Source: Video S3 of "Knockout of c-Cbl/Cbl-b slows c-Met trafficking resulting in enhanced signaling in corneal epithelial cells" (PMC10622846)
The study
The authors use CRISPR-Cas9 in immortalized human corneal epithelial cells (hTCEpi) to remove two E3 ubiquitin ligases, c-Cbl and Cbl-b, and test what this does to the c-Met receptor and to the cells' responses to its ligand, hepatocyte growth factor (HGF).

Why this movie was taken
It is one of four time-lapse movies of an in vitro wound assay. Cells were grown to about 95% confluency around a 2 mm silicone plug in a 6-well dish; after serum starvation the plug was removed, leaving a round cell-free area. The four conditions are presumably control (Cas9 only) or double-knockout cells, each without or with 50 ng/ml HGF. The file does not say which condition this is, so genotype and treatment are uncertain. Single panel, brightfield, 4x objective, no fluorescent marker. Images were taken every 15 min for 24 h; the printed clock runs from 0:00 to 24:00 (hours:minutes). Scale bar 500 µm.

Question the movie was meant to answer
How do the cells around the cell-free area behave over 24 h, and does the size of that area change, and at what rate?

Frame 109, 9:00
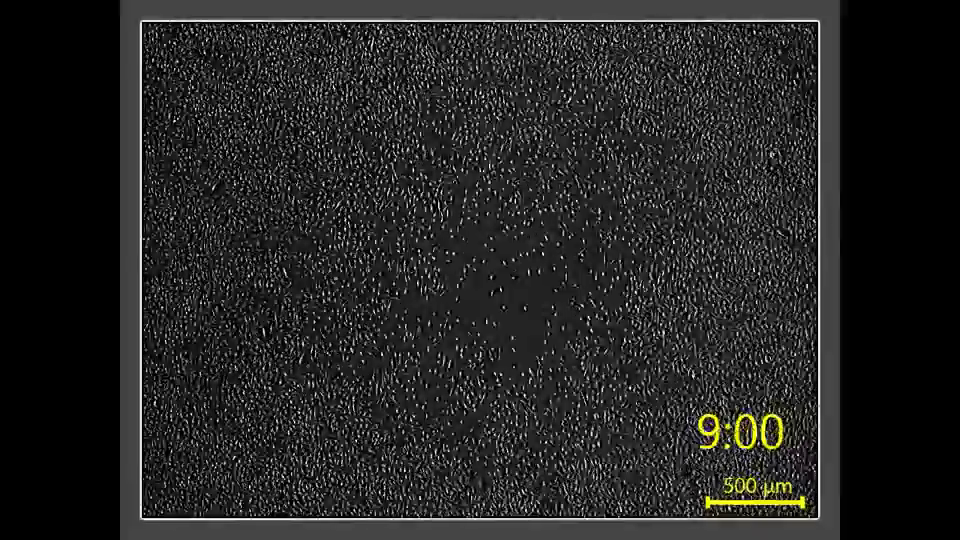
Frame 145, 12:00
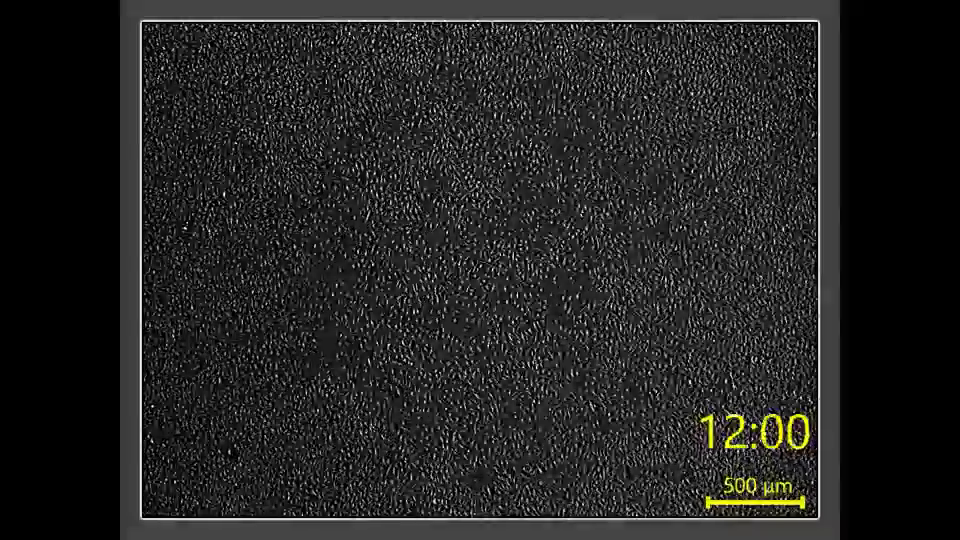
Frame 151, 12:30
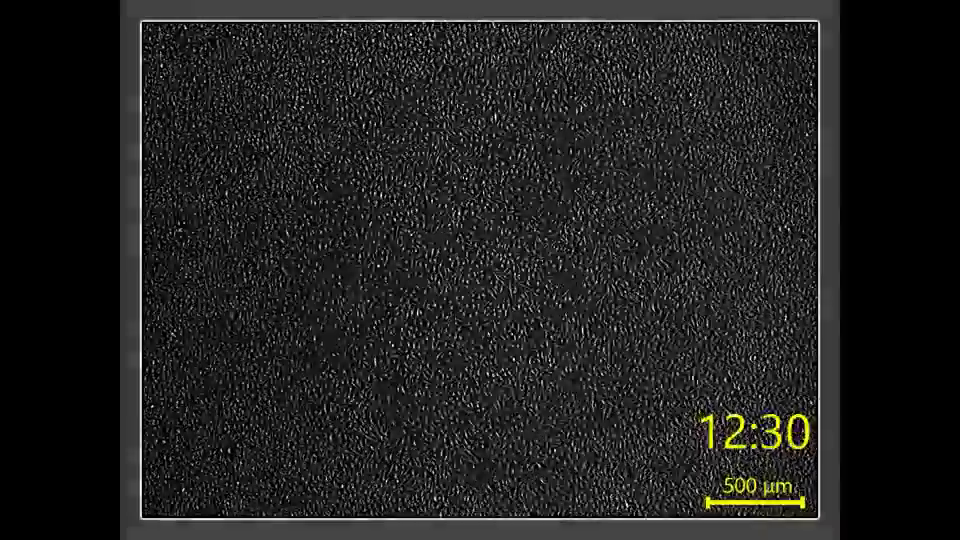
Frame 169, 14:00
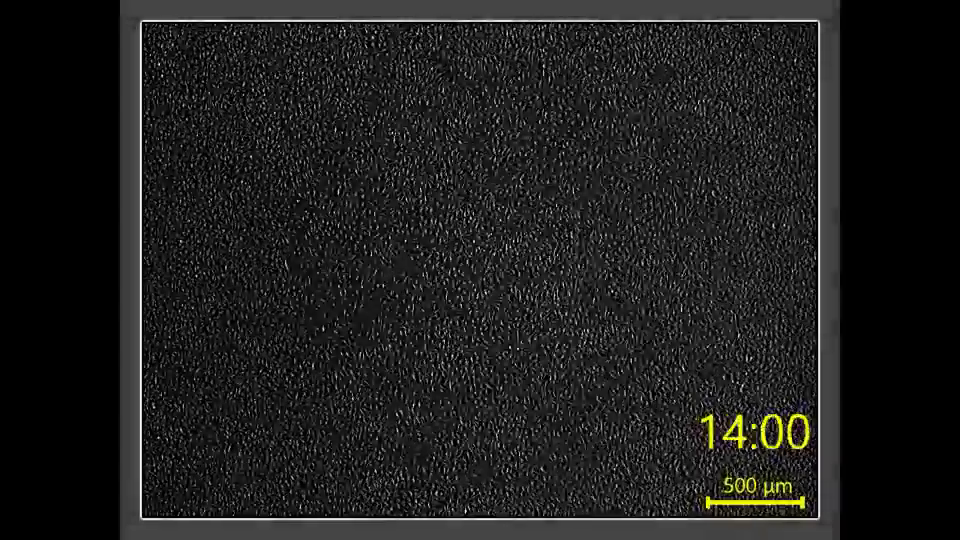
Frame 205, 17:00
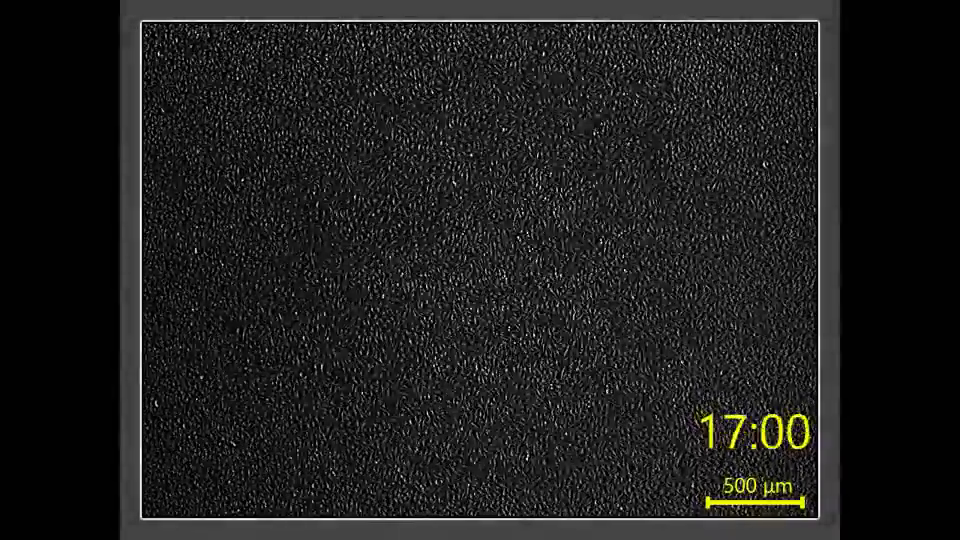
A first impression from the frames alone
Motility switches on everywhere together but switches off in the outer sheet first and the former gap last. Frames: the outer sheet begins holding its arrangement from about 8:00-9:00, when it is thinner than at the start. Cells in the former gap stay fully mobile at 12:00, show a first slowing near 14:00 and approach the sheet's calm only by about 23:00. Inference: neither a simple bath-wide fading of signal (it should quiet all cells together) nor crowding alone (the sheet calmed while less dense than when it became mobile) explains this. Cells may remember recent invasion, for example through fewer re-formed junctions, more receptor at the surface, or newer matrix contacts. Alternatively, a fading signal may act through a threshold set by local density. Receptor shut-off is where Cbl ligases would act, so the timing is relevant to the study.

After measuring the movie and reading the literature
Healed wound's interior stays restless for hours
After a sheet of human corneal cells closes a round hole, cells inside the old outline keep shuffling for hours while the surrounding sheet settles, and in one of four movies the border between them clearly stays near the old outline although cells drift inward.

First, what could not be tested: no movie shows matrix, receptor activity or junctions, and each condition has one movie. The cause below is inference.

Video S3 is the Cbl double knockout with HGF: the labelled panel in Fig S2 matches it. It closes by about 11-12 h.

The first reader saw cells start moving everywhere together and stop in the outer sheet first. Both hold in S3. In the first hour the 15-min image correlation falls from 0.76 to about 0.25 alike at three distances from the edge. The outer sheet stays near 0.15 until 7 h, then recovers to 0.33 at 10 h and 0.73 at 15 h. The gap core is at 0.05 at 13 h and reaches 0.64 only at 23 h.

Crowding alone does not explain it. Tiles matched for density and texture keep the difference, 0.18 inside against 0.66 outside at 14-16 h, and density barely predicts motion within either zone. The outer sheet moved hard when denser and was calm when thinner. But the peak count is crude, the gap is somewhat thinner, and a 14-17% density step lies at the border itself, so a smooth density effect stays open.

The reader proposed that cells remember invading. If so, the border of the restless zone should travel inward with them. Flow carries a ring of cells at the old edge at 9 h to 0.76 of the radius by 20 h; the border stays at 1.00-1.05 of the original hole from 8 to 20 h. This favours position, perhaps matrix laid down outside and missing under the plug; in the same cell line laminin-332 organisation sets cell speed. Three things count against it. The clear fixed border is 1 of 4 movies: S1, the other that closes, and S2 have looser or inward-moving borders. After 13 h the carried ring moves only 0.10 of the radius. And a memory set by crossing the line itself would look the same.

A more mobile gap appears in 4 of 4 movies, two of them still open at 24 h. Whole-sheet activation and one steady settling are seen in S3 alone.

The paper plots area only. The nearest study, of HGF-treated DA3 cells, reports the opposite order: front cells halt at closure and distant cells slow gradually. A decisive test is to coat the dish evenly, or strip cells and keep their matrix, before HGF; the border should vanish if the surface causes it.

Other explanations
(1) Memory of having led or invaded (first reader), about 20%. For: invaders remain mobile; the border moves inward in S2 and partly in S1. Against: in S3 a cell-carried border should go to 0.76 R between 9 and 20 h and does not.
(2) Fading HGF signal read through a local-density threshold, about 20%. For: phospho-Met decays over 12 h in Cas9 cells in the paper; in S3 density is lower inside, with a step at the border. Against: matched tiles keep the full difference and density hardly predicts correlation within zones (sector r between -0.37 and 0.30). Noisy peak counts and little overlap of large-sector density leave a smooth density effect open.
(3) Lingering tension and inward flow until the sheet balances, about 15%. For: inward flow declines with the restlessness. Against: does not by itself predict a near-fixed border.
(4) Imaging or compression artefact, about 5%. Texture is not lower inside in S3, result survives without drift correction, the same measure reads near 1 on bare plastic (S1) and near 0 on moving cells. For: blocky flat patches inside.
Bath-wide fading alone fails, since gap and sheet differ by hours. Crowding alone fails for the outer sheet: tiles at density 280-320 move at 3-5 h (0.13), tiles at 200-240 are calm at 15-17 h (0.69).

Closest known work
PMC3435317 (opened), the nearest: HGF-treated DA3 scratch wounds in brightfield. Same: velocity by distance from the wound through and after closure, distant cells recruited by HGF. Different: distant cells join layer by layer, not together; after closure FRONT cells halt and distant cells slow gradually, the opposite order; speed correlates with low density. Left as new: outer-first settling, and in one movie a near-fixed border at the old outline. PMC12798988 (opened): in hTCEpi, laminin-332 organisation and hemidesmosome maturation change cell speed and gap closure, pre-coating partly restores motility; nothing found on footprint or post-closure settling. PMC13404738 (passages): traction remains after closure of mm-scale circular gaps in TGF-b1-treated MEC1 cells; no regional order of slowing found. PMC5379206 (search abstract only): HGF homogenises tension in spreading MDCK islands.

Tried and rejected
Checks summed integer drift over time, moving zones and bringing the static frame into the outer zone; discarded and redone with pairwise shifts in image coordinates. A check returned nothing. Sigmoid fits at 7-11 h in S3 are pulled right by a late-calming right side (centres x 555-569), so the profile method is preferred; the fit at 21 h failed. Output of a check was cut before S4. Pulses of about 6 h in the outer sheets of S1 and S2 were not pursued; they could be shared plate conditions.

